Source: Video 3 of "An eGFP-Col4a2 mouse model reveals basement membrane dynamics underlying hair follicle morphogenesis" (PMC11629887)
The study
The authors make knock-in mice in which the endogenous collagen IV alpha 2 chain (COL4A2), a core basement membrane protein, carries a fluorescent tag. They film hair follicles developing in cultured pieces of embryonic dorsal skin.

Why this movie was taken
It is a pulse-chase experiment to follow COL4A2 that was present at a chosen place and time. The skin comes from mKikGR-Col4a2 embryos, whose COL4A2 is fused to the photoconvertible protein mKikGR. Unconverted protein is green; a 405 nm laser applied to rectangular regions converts it to red, shown here as magenta. Protein made after the conversion would be green. The paper notes that this line is dim, noisy and prone to photobleaching. Single panel, confocal; the matching figure shows maximum projections. One frame about every 28.5 min for about 19 h after conversion; clock at lower right (h:min:s). Scale bar 10 µm. No regions of the follicle are labelled in the frames.

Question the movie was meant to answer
What happens over time to the converted and unconverted COL4A2 signals in different parts of the follicle's basement membrane?

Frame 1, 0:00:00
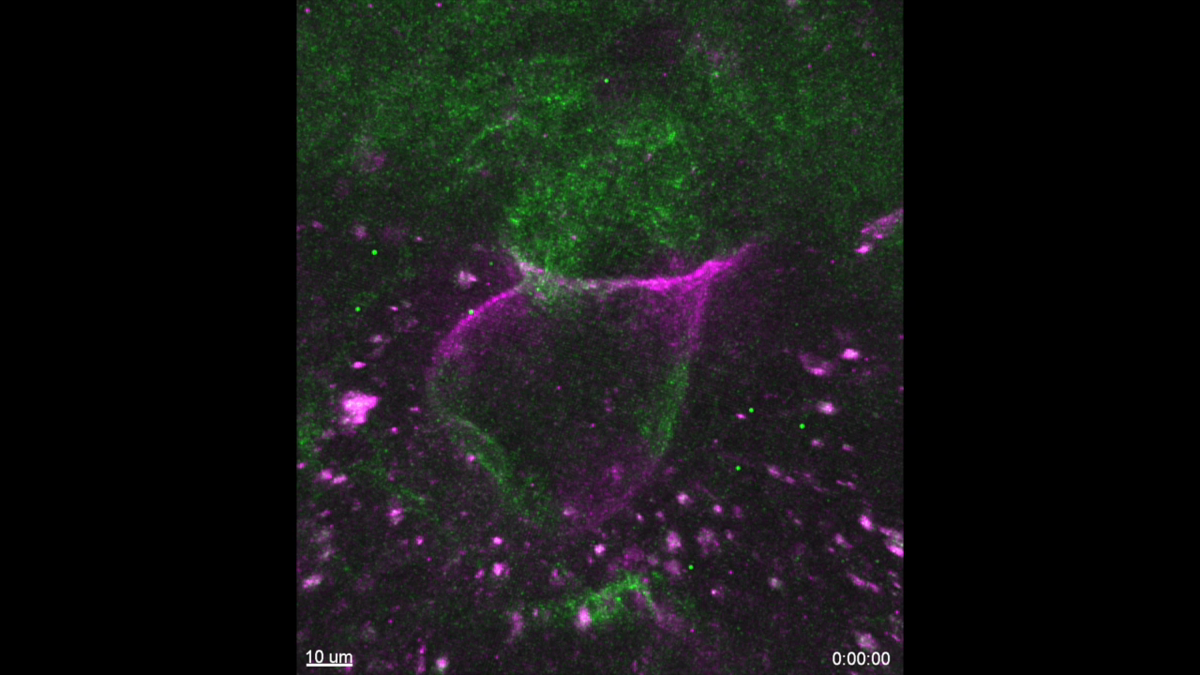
The follicle epithelium is growing as a rounded peg from the epidermis into the dermis, wrapped in a thin basement membrane that continues into the one under the epidermis. In basement membranes generally, collagen IV trimers containing the α2 chain are secreted and cross-linked into a network over laminin. This sheet must stay mechanically continuous yet gain area as the epithelium enlarges, so it could grow by stretching, by inserting new collagen, or by faster turnover in some regions.

Photoconversion marks the collagen IV already in place. Loss of converted signal without new unconverted protein would suggest removal, dilution or bleaching, while unconverted protein entering a converted stretch would suggest new deposition.

Now, just after conversion, the membrane carries alternating marked and unmarked segments. Converted COL4A2 lines the upper flanks and a line across the neck. Follicle epithelium is normally continuous with the epidermis, so this line is probably a fold of the membrane in projection. A weaker converted patch lies on one side of the lower end; unconverted COL4A2 remains along the middle flanks. On the lower wall opposite the weak patch, two faint edges lie close together, hinting at a shallow hollow. The mixed signal at one side of the neck suggests incomplete conversion or overlap in depth.

The grainy haze above is probably interfollicular basement membrane seen obliquely, plus background; in another tagged collagen IV mouse the epidermis itself carried no signal (PMC10557719). The bright clumps in the dermis lie outside any neat block, so they are probably cells, autofluorescent or carrying collagen IV; migrating dermal cells with collagen IV puncta are known (PMC10557719).

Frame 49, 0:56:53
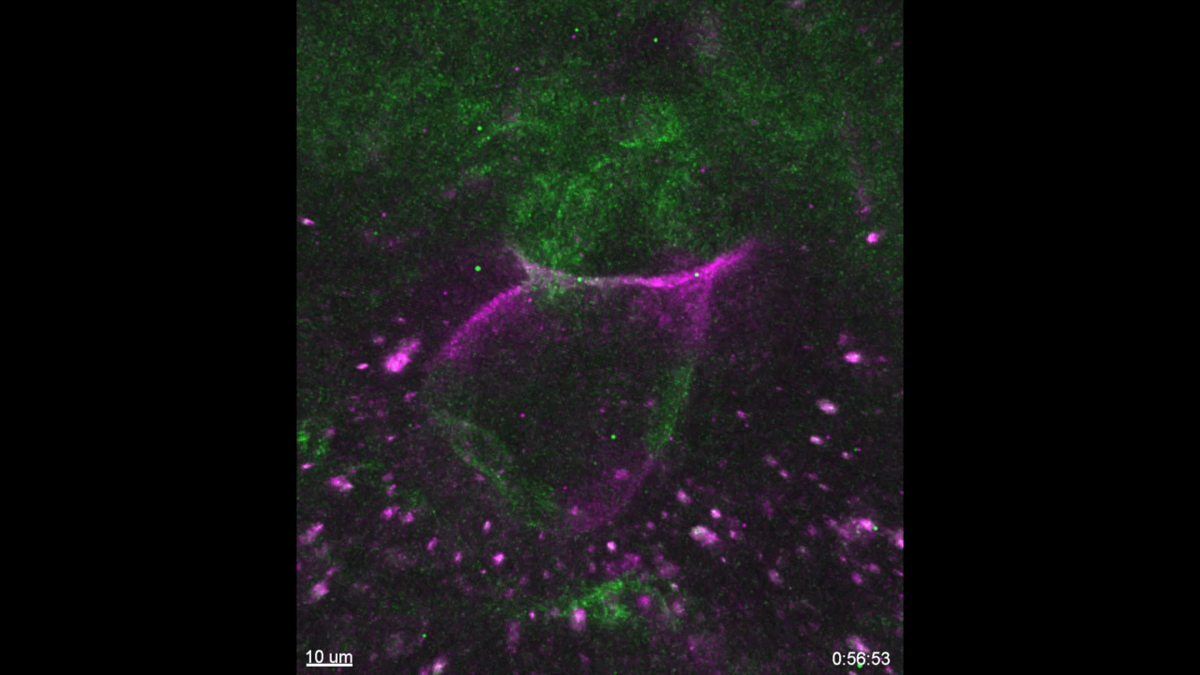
Over this first hour, the basement membrane keeps its marked and unmarked COL4A2 segments almost where they were. Converted protein still lines the upper flanks, the neck and the side of the lower end, and the borders with unconverted stretches stay recognisable. This argues against rapid mixing along the sheet, as expected if most of this collagen IV is held in a cross-linked network; photobleaching in embryonic mouse skin likewise found little mobile collagen IV over minutes (PMC10557719). The peg has not clearly lengthened, so growth has hardly tested the network yet.

The sheet does flex: the upper flank beside the mixed-signal neck flattens, and the two edges of the unconverted stretch below it part into a clearer lens, probably a fold or curved surface projected through depth. Its dimming could be bleaching or spreading in depth, so it is not evidence of removal, and unconverted signal on the converted flanks stays near background.

In the dermis, a large bright clump moves roughly 13 µm toward that flank and elongates, supporting a motile cell, possibly a macrophage, rather than anchored matrix.

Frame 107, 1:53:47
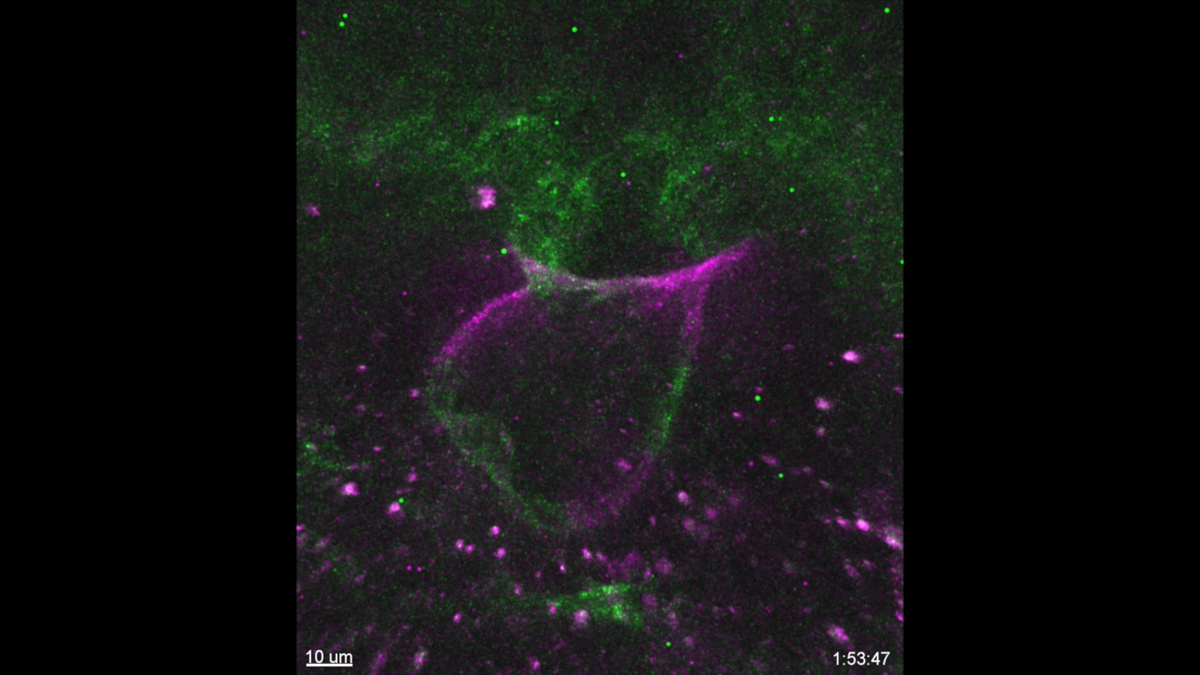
The basement membrane keeps flexing without its marked pieces mixing. The flank that had flattened bows outward again, mostly by 1:25, so that deformation was reversible, probably from changing pressure of epithelial or dermal cells against a compliant sheet. The borders between converted and unconverted COL4A2 stay near their earlier positions on both flanks, and the tip has not clearly advanced, so a largely stable network remains the best reading.

Below the rounded flank, the unconverted sheet's second edge fills out into a bulge over the epithelium. In projection, this could be a local indentation or a curved face seen through depth. The unconverted stretches are now at least as distinct as before, so their earlier dimming was probably geometry or focus rather than loss. No converted stretch is clearly gaining new green COL4A2.

The large dermal clump turns back from the flank, becomes ragged and is gone by 1:53, further favouring a motile cell. Another clump brightens above the neck, but its identity with the first cannot be established.

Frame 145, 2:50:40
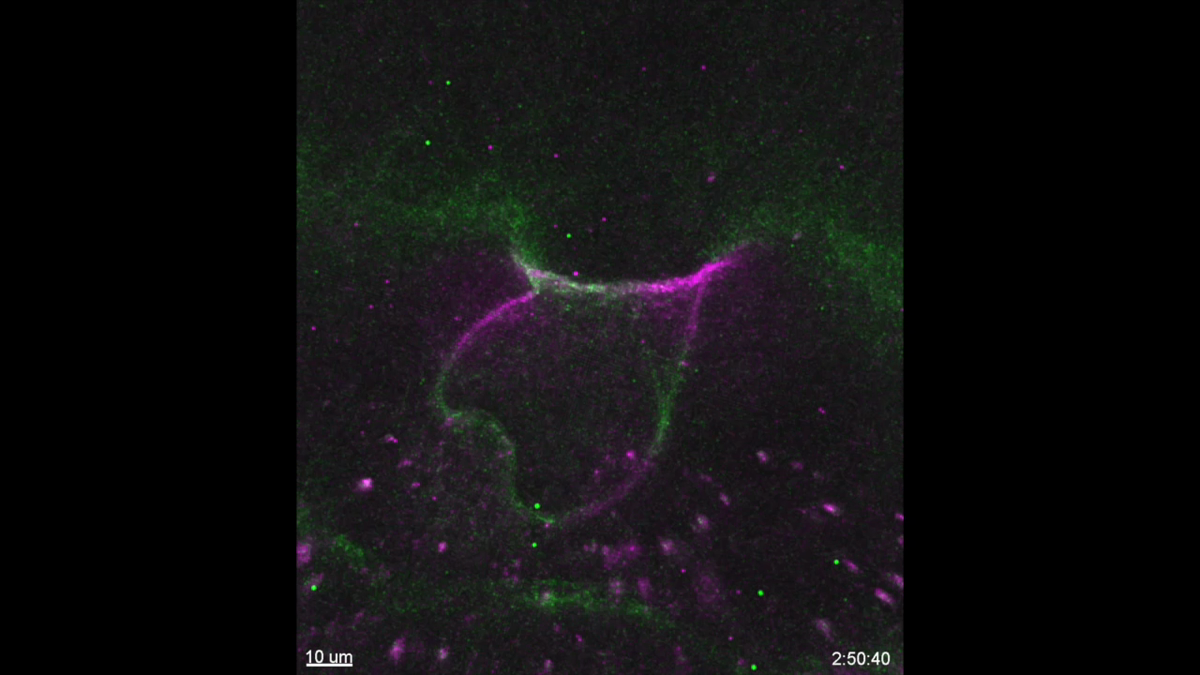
The follicle's lower flank now shows a real indentation, a concavity roughly 6–7 µm deep with a mouth about 25 µm across in the unconverted basement membrane. Until 2:22 its inner edge, already about that deep, overlapped an outer, convex edge. By 2:50 only the inward-curving edge remains, supporting the earlier idea of a curved wall seen through depth. The haze above, the unconverted patch in the dermis and the membrane's sharpness all change in that same step, so a depth shift probably revealed the hollow, rather than the sheet folding suddenly.

Dermal condensate cells, the clustered fibroblasts beneath a growing follicle, probably occupy this hollow: a field of fine speckle fills it and the dermis just outside, and collagen IV strands form a basket around condensate cells in other mouse skin (PMC10557719). If so, the unconverted concave face is the true tip, though these cells are unlabelled.

Converted COL4A2 still lines the upper flanks, the neck line and the opposite lower edge, with similar borders. The network therefore bends while its collagen remains locally retained. Unconverted signal is still very weak on the converted flanks, but the middle of the neck line begins to gain it. The fainter haze cannot be read as lost protein.

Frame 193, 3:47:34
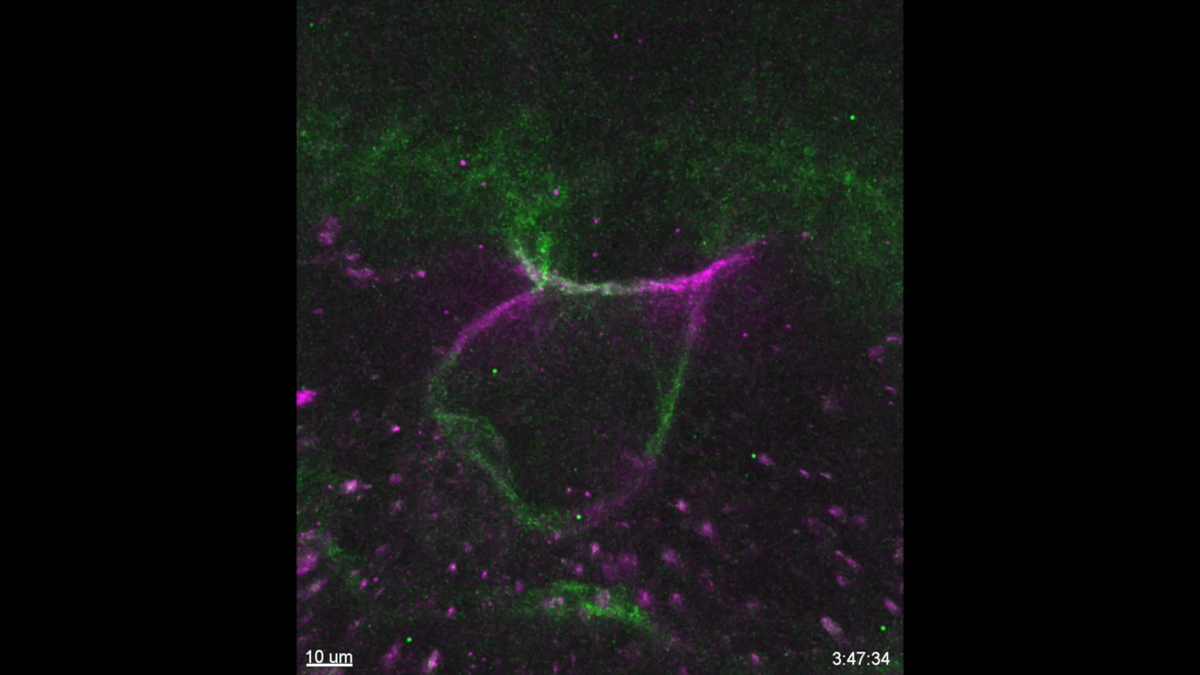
The indented wall again shows two edges of unconverted COL4A2. By 3:19 an outer, nearly straight edge spans the mouth of the hollow while the inward-curving edge remains, and at 3:47 both persist with a narrower gap. This supports a local dimple in a curved wall seen through depth; the single edge at 2:50 did not mean the whole wall had folded inward. Dermal cells probably still fill it.

The converted upper flanks keep their borders, so the collagen network still holds its protein in place. A weak unconverted signal starts to show along the converted flank beside the hollow, a first, uncertain hint of addition. The converted patch near the lower end looks fainter and more diffuse, but focus or bleaching could explain that as well as loss.

Above the mixed-signal neck, unconverted signal strengthens into a grainy column, probably interfollicular basement membrane rising from the follicle's shoulder and seen obliquely. The haze and an elongated dermal structure, perhaps a vessel's basement membrane, brighten too, so depth is likelier than new synthesis. Beside the upper flank, clumps appear by 3:19 and shift by 3:47, consistent with motile cells.

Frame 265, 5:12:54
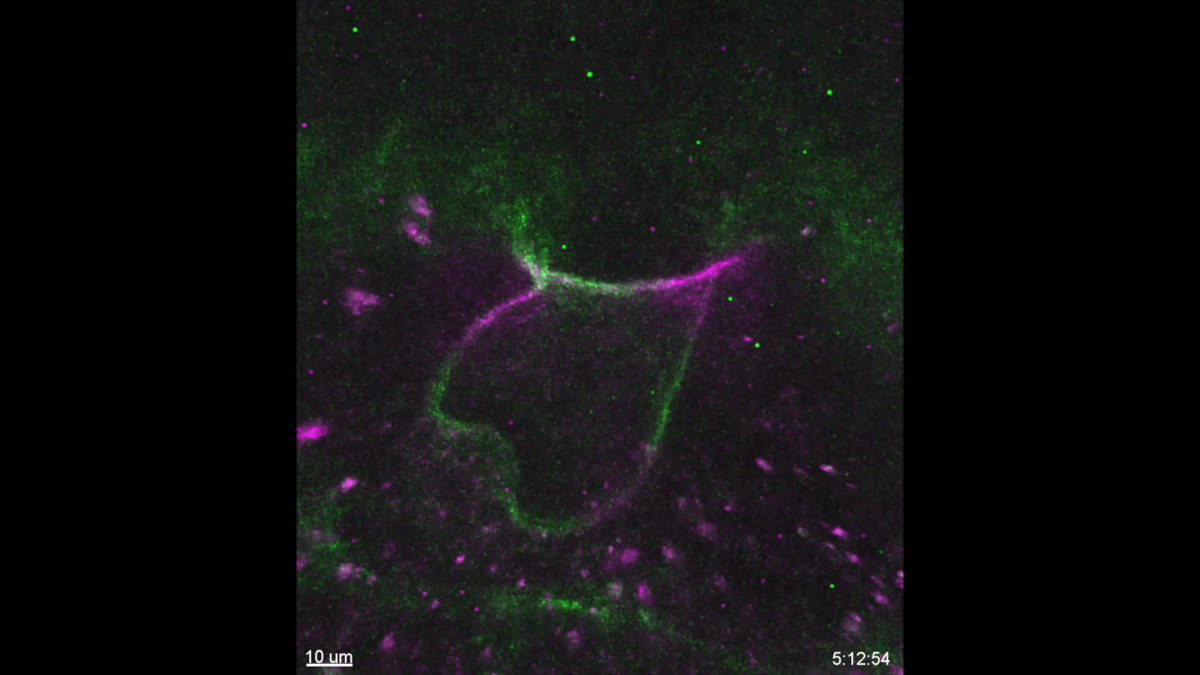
The follicle's basement membrane now begins to gain unconverted COL4A2 inside its marked stretches. On the upper flank beside the hollow it is more than twice its starting level, and on the marked lower patch it has roughly doubled since 3:47, while the never-converted stretch of the opposite flank stays about equally bright. Brighter focus would raise all of these together, so new or newly arriving collagen IV is the better reading. Converted protein also fades there, but bleaching, focus and loss cannot be separated. The middle of the neck line gains unconverted signal too, although it began mixed. The flank border stays put, so protein is probably being added in place rather than sliding along the sheet.

The follicle's indented wall shows a hollow about 7 µm deep, little changed from 2:50. Both unconverted edges are present until 4:16. At 4:44 only the inward-curving edge remains, and the grainy column above the neck fades sharply, pointing again to a depth change. By 5:12 the column has partly returned, but only a faint outer trace has. The lower lobe rounds off without clearly advancing.

Beside the upper flank, clumps regroup between frames, again like motile cells.

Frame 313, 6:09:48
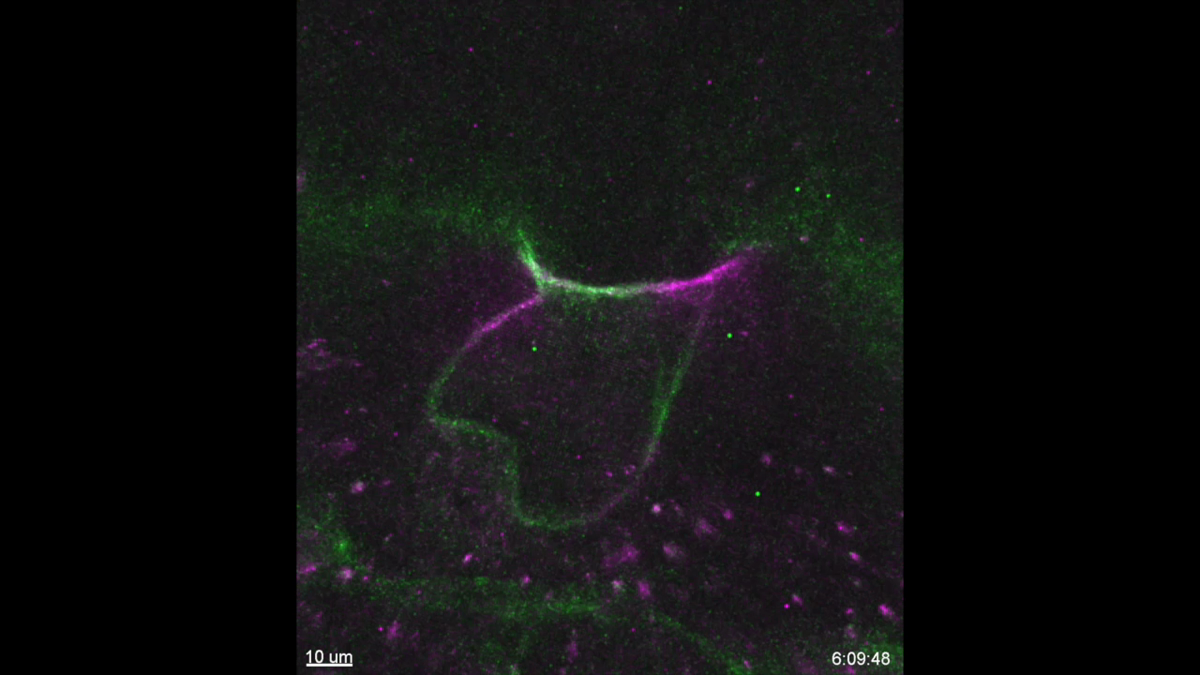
The follicle's hollow deepens to about 9 µm with a sharper corner, while unconverted COL4A2 keeps entering the marked basement membrane. At 5:41 unconverted COL4A2 shows both edges again; by 6:09 only the inward-curving one remains, while the haze and the grainy column fade to a thin line. That joint change is a depth shift, but 6:09 is still deeper than the similar single-edge frames at 2:50 and 4:44, so part of the deepening is probably real. The opposite unconverted flank now splits into two faint edges, so it too probably curves through depth.

Converted COL4A2 on the flank beside the hollow keeps its border as unconverted signal rises along that stretch. The neck line is increasingly unconverted toward its middle, and has been through several depth shifts, so overlap in one frame does not explain it; bleaching of converted protein cannot create the added unconverted signal. The far end of the neck line, toward the interfollicular membrane, stays almost purely converted, so the addition looks regional.

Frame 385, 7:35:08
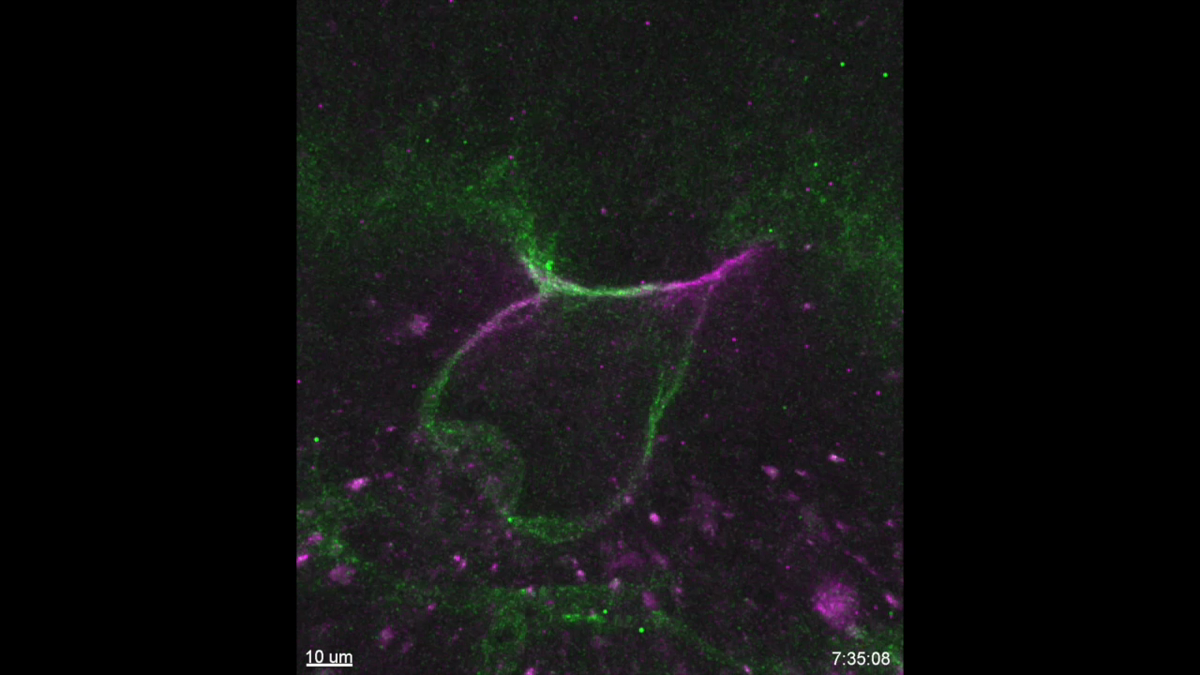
The follicle's basement membrane passes a turning point at its lower end: by about 7 h the patch first marked as converted carries as much unconverted as converted COL4A2. The upper flank beside the hollow changes more slowly, still mostly converted, but its unconverted signal has roughly quadrupled since conversion. The neck line's middle is now mainly unconverted, while its far end remains strongly converted with almost no unconverted protein. Bleaching could dim the converted signal everywhere but could not add unconverted protein in some stretches only, so local COL4A2 addition is well supported, fastest toward the lower end. Segment borders still hold, so the marked collagen stays in place while new protein joins it.

The hollow becomes a smooth pocket about 9–10 µm deep. Its wall shows a second edge at 6:38, sharpens to one at 7:06 and doubles again by 7:35, while the grainy column above the neck brightens and fades in step. The imaged depth is probably alternating, so the rounding is provisional. Epithelium growing around condensate cells remains plausible.

A ragged clump about 10 µm wide appears in the dermis by 7:35, probably a motile cell entering the imaged depth.

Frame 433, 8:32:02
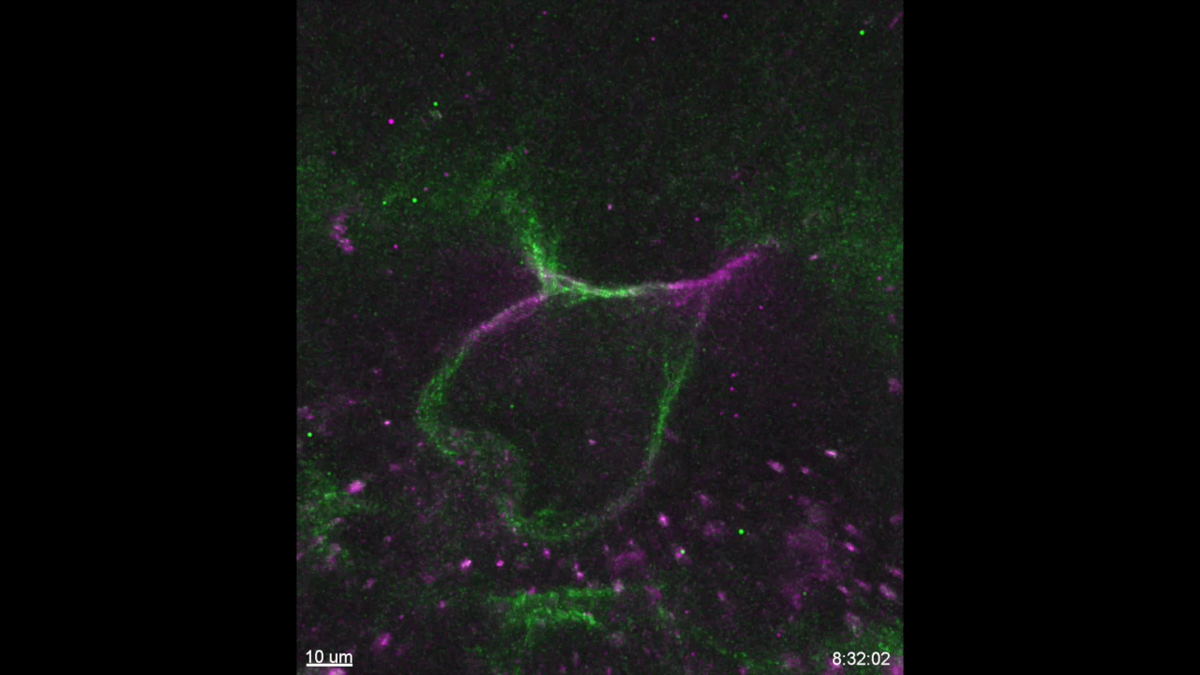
The follicle bends little further over this interval, while its basement membrane goes on gaining unconverted COL4A2. At 8:03 the unconverted wall is one crisp edge around a square-cornered hollow about 11 µm deep. By 8:32 it is a broad, diffuse band while the grainy column above the neck strengthens, so the apparent filling is probably the same depth alternation. The lower lobe does not clearly advance.

The converted flank beside the hollow still looks distinctly marked at 8:32 with its border nearly unchanged, but its unconverted signal has not fallen back, so the earlier paling was not just noise. Converted collagen is retained there as new protein is added among it. The neck line stays mainly unconverted through its middle and now splits into two strands near the mixed end. Overlapping folds probably shape those strands, but folding alone does not explain why unconverted signal climbs while the far neck stays converted.

In the dermis, a second large clump joins the first at 8:03, and only a faint ragged one remains at 8:32, consistent with motile cells changing depth or shape.

